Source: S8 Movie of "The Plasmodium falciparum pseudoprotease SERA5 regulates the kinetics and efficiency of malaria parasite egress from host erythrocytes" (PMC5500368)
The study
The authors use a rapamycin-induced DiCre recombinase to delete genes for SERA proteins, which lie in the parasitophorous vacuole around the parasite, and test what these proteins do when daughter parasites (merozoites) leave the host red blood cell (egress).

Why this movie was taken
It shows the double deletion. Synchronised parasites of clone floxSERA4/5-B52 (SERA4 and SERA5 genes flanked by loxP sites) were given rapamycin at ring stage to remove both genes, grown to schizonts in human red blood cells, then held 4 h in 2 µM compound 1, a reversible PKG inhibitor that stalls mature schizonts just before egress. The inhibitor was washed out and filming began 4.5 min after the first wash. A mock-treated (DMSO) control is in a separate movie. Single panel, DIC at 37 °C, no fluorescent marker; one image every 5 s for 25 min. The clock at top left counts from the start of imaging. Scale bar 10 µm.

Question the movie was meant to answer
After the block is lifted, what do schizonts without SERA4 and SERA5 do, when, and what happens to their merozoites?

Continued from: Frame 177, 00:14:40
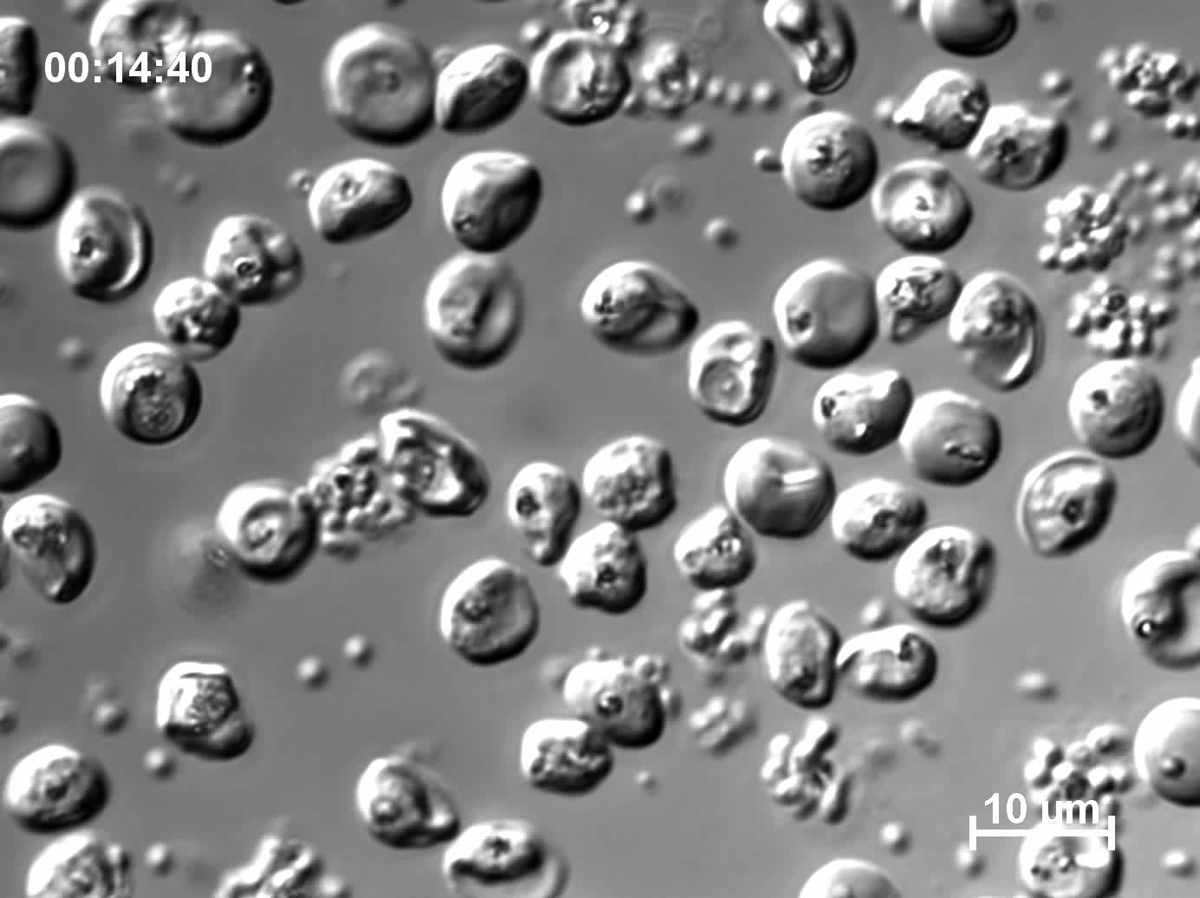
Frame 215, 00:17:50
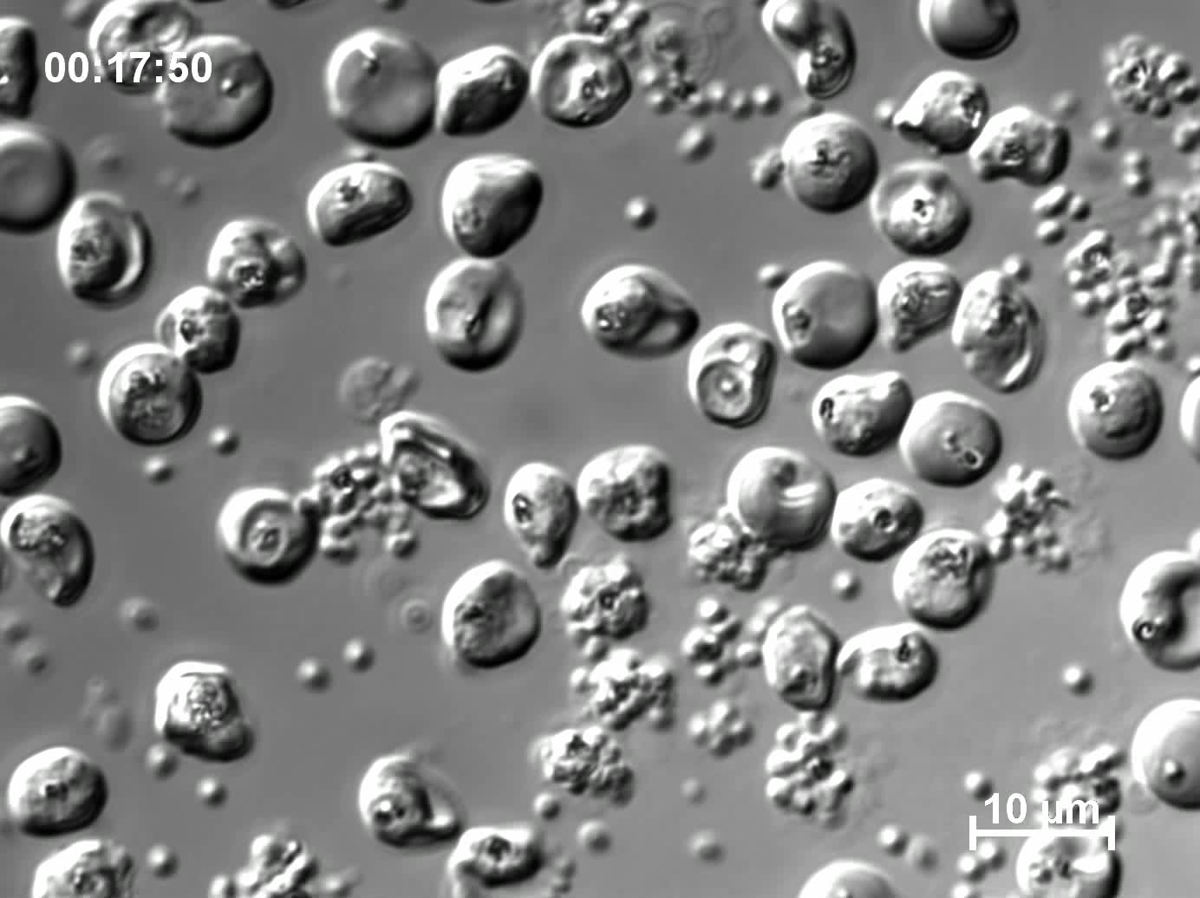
Egress is now at its busiest so far: five schizonts open in about three minutes, reaching roughly 22 minutes after washout began. The schizont against the large smooth red cell rounds by 00:14:45 and is ragged by about 00:15:00. The central one opens between 00:16:30 and 00:16:35.

The right-hand oval cell shows the order best. Its broad host cytoplasm is still present at 00:15:10 but fades over the next 15 seconds, leaving a rosette inside a faint round rim. The rim holds until about 00:15:50, then collapses to one side by 00:15:55 as the merozoites shift out. The host cell therefore probably leaked its haemoglobin about 30 seconds before its membrane gave way; in other work the host membrane is permeabilised just before it ruptures (PMC8167364). The lower cell of a touching pair follows a similar course, fading at 00:15:30 and shedding its rim by 00:15:50. Its partner rounds up between 00:16:40 and 00:17:15 and opens by 00:17:20, so contact does not synchronise them.

New groups stay compact beside these ghosts. The older rosettes near the right edge, however, have loosened into a broad scatter with some single merozoites. Tethering is therefore less lasting than I suggested earlier, at least in some groups. Merozoites touch neighbouring cells, but I see no convincing invasion.

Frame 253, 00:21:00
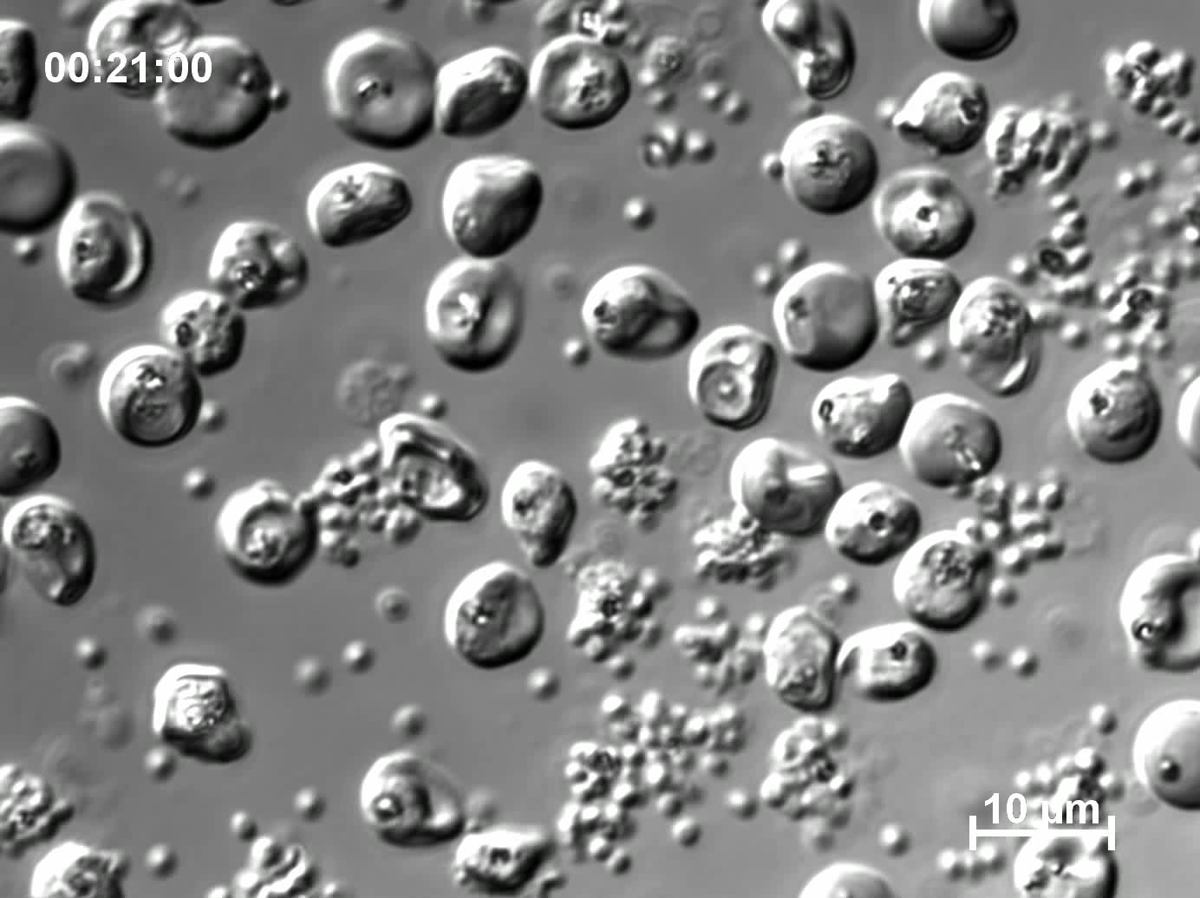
Egress pauses and then resumes in a burst, reaching about 25.5 minutes after washout began. No schizont visibly opens for more than two minutes; then three do so within about 30 seconds. The one near the lower-left corner goes from an intact outline at 00:20:05 to a rosette at 00:20:10. The lobed schizont near the centre rounds up from about 00:20:10 and opens by 00:20:25. At the upper right, an indented, lumpy cell becomes round between 00:20:15 and 00:20:30 and opens by 00:20:40. In other work the vacuole rounds up without swelling before its membrane breaks, and the host membrane ruptures later (PMC11731718), so these cells were probably passing through the last stages. The three are far apart, so their closeness in time may be chance. The central group remains compact beside a faint fringe, probably collapsed membrane.

Below the centre, the groups from the two formerly touching schizonts meet again by about 00:18:30 and then loosen into a mixed patch with single merozoites around it. Merozoites from different schizonts can thus share a patch, so clustering does not always mean one enclosing remnant; surface adhesion or simple crowding may contribute. Other rosettes stay compact, so dispersal varies between groups. Several pigmented cells remain closed, and contacts with red cells show no convincing invasion.

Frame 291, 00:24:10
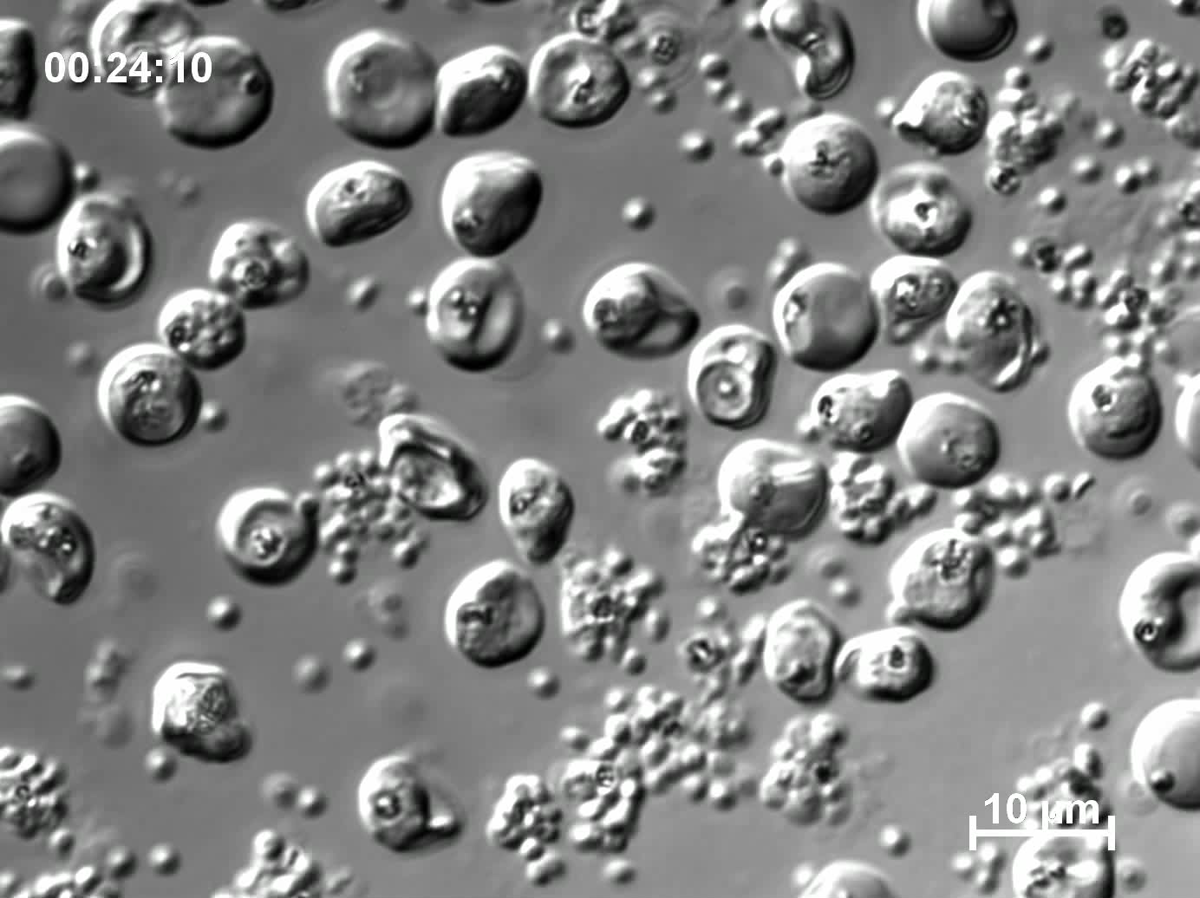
Three more schizonts break down by about 28.5 minutes after washout began. The lumpy cell at the lower edge turns abruptly round at 00:21:45 and begins to open at 00:21:50; the one near the lower-left corner opens by 00:22:30. The oval cell beside the large smooth red cell keeps its outline and compact haemozoin through 00:22:10, then loses its host relief over about 15 seconds. Its merozoites form a rosette inside a still smooth, round margin until about 00:22:50, and the margin is ragged by 00:23:10. Haemoglobin probably leaked out before the membrane failed, as in the earlier right-hand cell. The late responders therefore still complete rupture, so SERA4 and SERA5 are not strictly required for it.

Dispersal remains uneven. The oval cell's merozoites still surround their haemozoin at 00:24:10, whereas one older group has loosened enough to expose a residual body with few merozoites around it, which suggests that attachments can yield. Neighbouring groups stay compact, probably through membrane remnants or adhesion.

A closed schizont at the left has become evenly lobed, probably approaching rupture. The smooth red cell tapers toward touching merozoites, perhaps because they adhere to it, but I see no convincing invasion.

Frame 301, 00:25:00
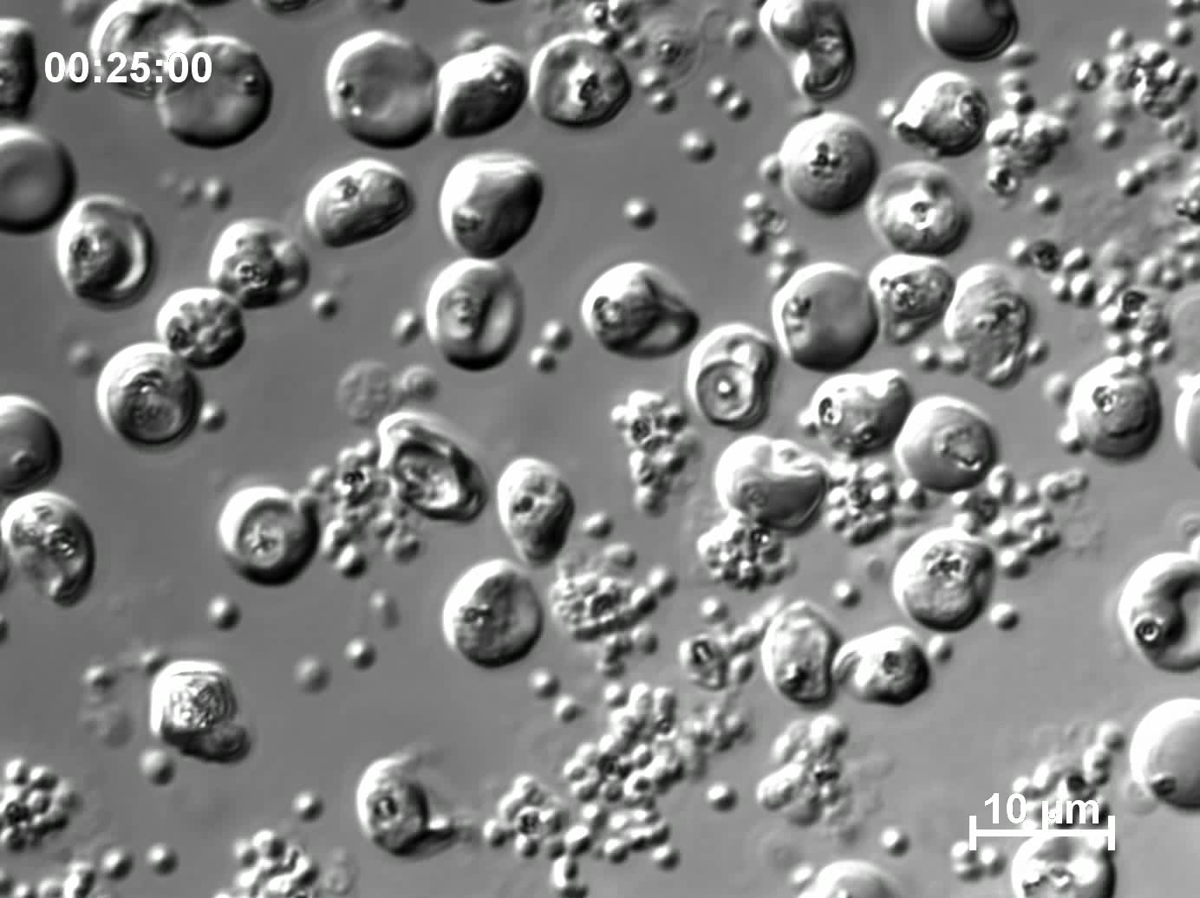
No schizont clearly opens in these last 50 seconds, to about 29.5 minutes after washout began, so the movie ends with egress under way but unfinished. The evenly lobed schizont at the left still holds its outline, and several pigmented cells remain closed. They may be slower to resume after the PKG block, less mature or unable to rupture.

Released merozoites reshuffle within their groups more than they leave them. The group above the smooth red cell stretches into a narrower column, while the one below still surrounds its haemozoin, which fits flexible links such as adhesion or membrane remnants. The smooth red cell gains a notch from about 00:24:50, near touching merozoites; they may be deforming it, but I see no convincing invasion. One infected cell near the right-hand groups looks slightly flatter in the final frame, but the change is much smaller than the fading of host cytoplasm in cells that opened, so leakage is not established.

Without SERA4 and SERA5, many schizonts therefore rupture but merozoites disperse unevenly. The control must show whether timing or clustering is abnormal.

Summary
Mature schizonts hold merozoites inside two barriers, the vacuole membrane and the host red-cell membrane with its skeleton. In other work, PKG triggers SUB1 release, the vacuole rounds up and breaks, and the host membrane is permeabilised and ruptures minutes later (PMC8167364, PMC11731718). Here, without SERA4 and SERA5, schizonts stayed closed at first. One ruptured between 00:02:00 and 00:02:05, about 6.5 minutes after washout began, leaving a collapsing ghost. Egress then spread cell by cell, with at least two more openings by 00:07:25, five between 00:14:40 and 00:17:50, three within 30 seconds near 00:20:25, and about 20 by 00:24:10. Many cells showed lobed merozoites, sometimes for minutes, and several rounded up for 10 to 30 seconds before opening in about 5 seconds. At least two lost their host cytoplasm about 30 seconds before the merozoites shifted out of a faint rim. Merozoites usually emerged as rosettes about 6 to 8 µm across rather than scattering. Some loosened over minutes and shed single merozoites, while others still surrounded their haemozoin at 00:25:00. Membrane remnants or adhesion probably held them. Several pigmented cells never opened, and no convincing invasion was seen.

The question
Largely answered for this field. Schizonts without SERA4 and SERA5 can complete egress after the block is lifted, so neither protein is strictly required for rupture, assuming both genes were efficiently deleted, which DIC cannot confirm. Openings ran asynchronously from about 6.5 to at least 27 minutes after washout began (compare 00:00:00, 00:07:25 and 00:17:50). In the matching DMSO control, the first rupture I found came at about 00:12:05, by which time seven schizonts had opened here. At least two control schizonts scattered mostly single merozoites over 10 µm or more within about 40 seconds, although another group stayed loosely clustered. Loss of the pair therefore probably makes egress start early and release merozoites poorly (see 00:14:35 and 00:25:00), but this compares one field of each. Nor does this double deletion separate the roles of SERA4 and SERA5.

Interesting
1. One group split from the central schizont by 00:09:00 and stayed together without visible haemozoin. The residual body is therefore probably not the only tether; collapsed membrane, seen as faint fringes, or sticky merozoite surfaces could hold it. I am moderately sure of the clustering, not its cause. Labelled vacuole and host membranes, or gentle shear after opening, would test this.

2. Touching schizonts ruptured about 1.5 minutes apart (00:15:50 and 00:17:20), whereas three distant ones opened within 30 seconds (00:20:10 to 00:20:40). Each cell probably keeps its own schedule, with little triggering by neighbours. I am fairly sure for the pair; pairwise timing across many cells and the control would test it.

3. The right-hand oval cell lost its host cytoplasm between 00:15:10 and 00:15:25, yet a faint rim enclosed its merozoites until about 00:15:50. Its host membrane probably leaked haemoglobin before rupturing, so these two steps can be separate without SERA4 and SERA5. I am moderately sure of the order. Haemoglobin absorbance imaging, or entry of fluorescent phalloidin, would test it.

